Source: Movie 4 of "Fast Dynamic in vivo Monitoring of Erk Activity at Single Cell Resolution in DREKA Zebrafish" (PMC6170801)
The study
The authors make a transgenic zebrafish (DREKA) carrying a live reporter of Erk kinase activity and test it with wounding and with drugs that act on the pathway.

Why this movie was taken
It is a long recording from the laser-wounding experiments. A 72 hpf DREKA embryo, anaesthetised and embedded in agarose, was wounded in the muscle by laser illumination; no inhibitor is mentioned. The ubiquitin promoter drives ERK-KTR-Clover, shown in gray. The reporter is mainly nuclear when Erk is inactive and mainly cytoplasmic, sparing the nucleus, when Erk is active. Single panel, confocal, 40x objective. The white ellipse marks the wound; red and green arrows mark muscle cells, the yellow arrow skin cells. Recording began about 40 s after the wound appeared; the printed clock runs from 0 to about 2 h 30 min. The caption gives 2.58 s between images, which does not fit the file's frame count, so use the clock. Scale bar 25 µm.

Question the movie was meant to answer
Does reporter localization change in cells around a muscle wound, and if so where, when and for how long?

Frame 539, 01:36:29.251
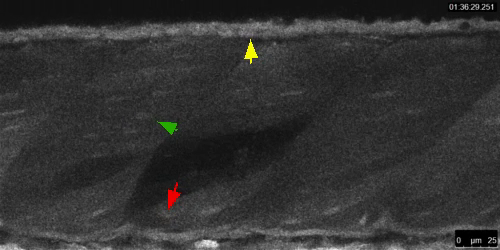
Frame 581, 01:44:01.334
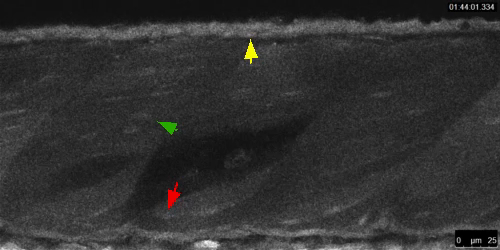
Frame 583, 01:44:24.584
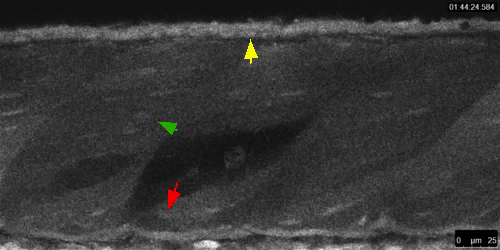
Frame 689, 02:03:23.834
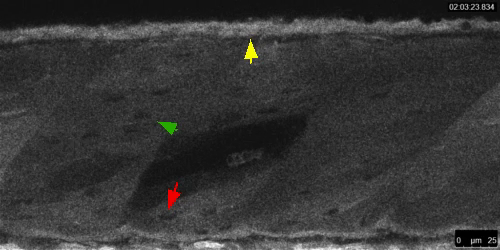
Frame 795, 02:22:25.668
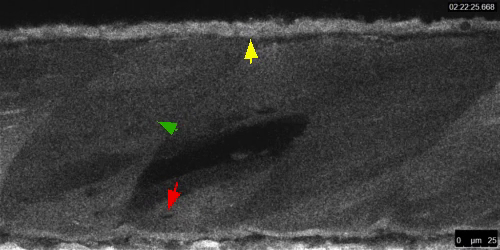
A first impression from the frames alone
A late Erk wave, nearly two hours after injury, starts from the damage as the infiltrating cells reorganise. Seen: nuclei that had regained brightness (01:44 to 01:51) are dark by 01:55:51 in all three segments. Onset is earliest at the damage margin (about 01:53:40) and latest in the farthest responders (about 01:56 to 01:58). The large bright mass in the damage condenses and breaks into separate rounded bodies at 01:53 to 01:54. Established: wound cues such as ATP, growth factors and ROS are expected shortly after injury. A delayed, tissue-wide wave needs a new source. Inference: leukocyte activity such as lysis, degranulation or fibre-corpse breakdown, or a late collapse of the dead fibre, may release a second dose of cue. That would link innate immune clearance to Erk re-activation in intact muscle. This is one coincidence in one fish, so causality is open.

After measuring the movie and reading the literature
Late Erk wave follows the wound reopening
Nearly two hours after a laser wound in fish muscle, 26 measured nuclei around it switch Erk back on within about two and a half minutes, as the wound edges move apart; the authors already report this as a second rupture, and the movie does not show that immune cells caused it.

Limits first. This is one fish in one plane. No movie with an unwounded or leukocyte-depleted fish lasts long enough to test the late event, and Movies 3 and 7 end at 17-18 min. Cause is therefore inferred throughout.

The second Erk wave is real. In 26 nuclei chosen because they darken, the reporter leaves the nucleus with half-times of 113.55 to 116.15 min, earlier near the damage (Spearman 0.67). Nuclei-like spots near the image edges stay bright, and drift is 0.2 px or less. The reader's times and order hold.

The bodies inside the dead fibre are also real. They appear at about 95 min, cover most area at 109, condense from about 112 and split at 114-115 min. That they are leukocytes is inference. They were present for about 17 min without an Erk response, and splitting is no earlier than the wave. Against my reading, distance from the bodies orders the onsets just as well as distance from the damage.

What the reader missed is movement of the wound. At 10 of 10 sites the lower edge moves outward, by a median 2.3 px, half-way at 113.05 min. It is the largest such step in the movie; the quiet period reaches only 0.27 px. All 26 half-times follow it, but by one or two minutes, and at the stricter 10% level only 13 of 26 do.

The paper already says this. Its text and movie caption describe the wound breaking open again at about 1 h 54 min, and Figure 2F marks '2nd rupture'. The authors call the response simultaneous; the pixels show a short outward order. The passages read do not mention the bodies.

One leftover is worth a look. The second largest widening is at about 13-14 min (9 of 10 sites), with no bodies visible. It comes before the first response of 13 of 26 nuclei (16.2-21.1 min), and 5 of 7 already-dark nuclei darken again. Cell 1 in Figure 2F also dips and rises there. So widening followed by Erk seems possible without infiltrating cells. But two events in one fish do not prove cause, and in Movie 3 the first activation happens while the wound area soon shrinks. In vessels, published work found rapid wound Erk without macrophages.

Verdict: observation confirmed; reopening of the wound best explains it (about 0.75); an immune trigger is not shown (about 0.17 in all). The main finding is already in the source paper.

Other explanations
1. Infiltrating cells cause the reopening (about 0.10). For: their area peaks at 109 min and they condense from about 112 min, during opening. Against: one coincidence; the earlier widening had no visible bodies; identity unproved.
2. Infiltrating cells release the cue directly (about 0.07). For: distance from bodies orders the onsets as well as distance from damage. Against: present about 17 min with no Erk response; splitting is not earlier than the wave; the step at 16-21 min had no visible bodies.
3. Focus, gain or bleaching artefact (about 0.03). Against: small drift, ratio measure, graded order, edge nuclei unchanged. A small local out-of-plane movement cannot be ruled out and could add to apparent edge motion.
4. Oscillation unrelated to damage, or muscle twitch moving tissue (about 0.05). Against: order from the damage, distant muscle hardly moves. No unwounded long movie exists to test this.

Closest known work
PMC6170801 (source; passages and Figure 2 opened): same movie, same wave, same cause (second rupture). Left over: a 2.6 min outward order rather than 'simultaneous', measured edge motion, the bodies, and a possible earlier reopening.
PMC8175085 (passages opened): nearest other paper; zebrafish Erk reporter after vessel wounding, rapid Erk in vessels does not need macrophages, muscle and skin Erk after puncture is transient by 3 h. Differs: no late rupture wave seen in the passages read.
PMC4337632 and PMC8298094: search abstracts only, not opened; leads on ERK spread and neutrophil swarm release.

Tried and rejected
Corrected from my first draft: I wrote that most nuclei first responded at 15-21 min; a stricter level test gives 13 of 26, with 7 dark by 10 min and 6 unclear. Several early sigmoid fits in a check were meaningless (nuclei 9, 31, 34) and are not used. Edge fits at x=215, 250 and top 220 were poor and were replaced by the median of 10 lower-edge sites. Optical flow gave only a rough direction. Movie 3 and 7 onset fits were automatic: Movie 3 median 2.6 min, all by 7.2, distance order not significant (rho 0.32, p=0.10); Movie 7 rho -0.21, p=0.11. Frames of Movie 3 show dark nuclei by 3-5 min. Movies 5 and 6 were not opened: inhibitor movies without Erk activation by caption. Drift, repeated frames, gain and laser-power steps were checked and do not explain the wave.

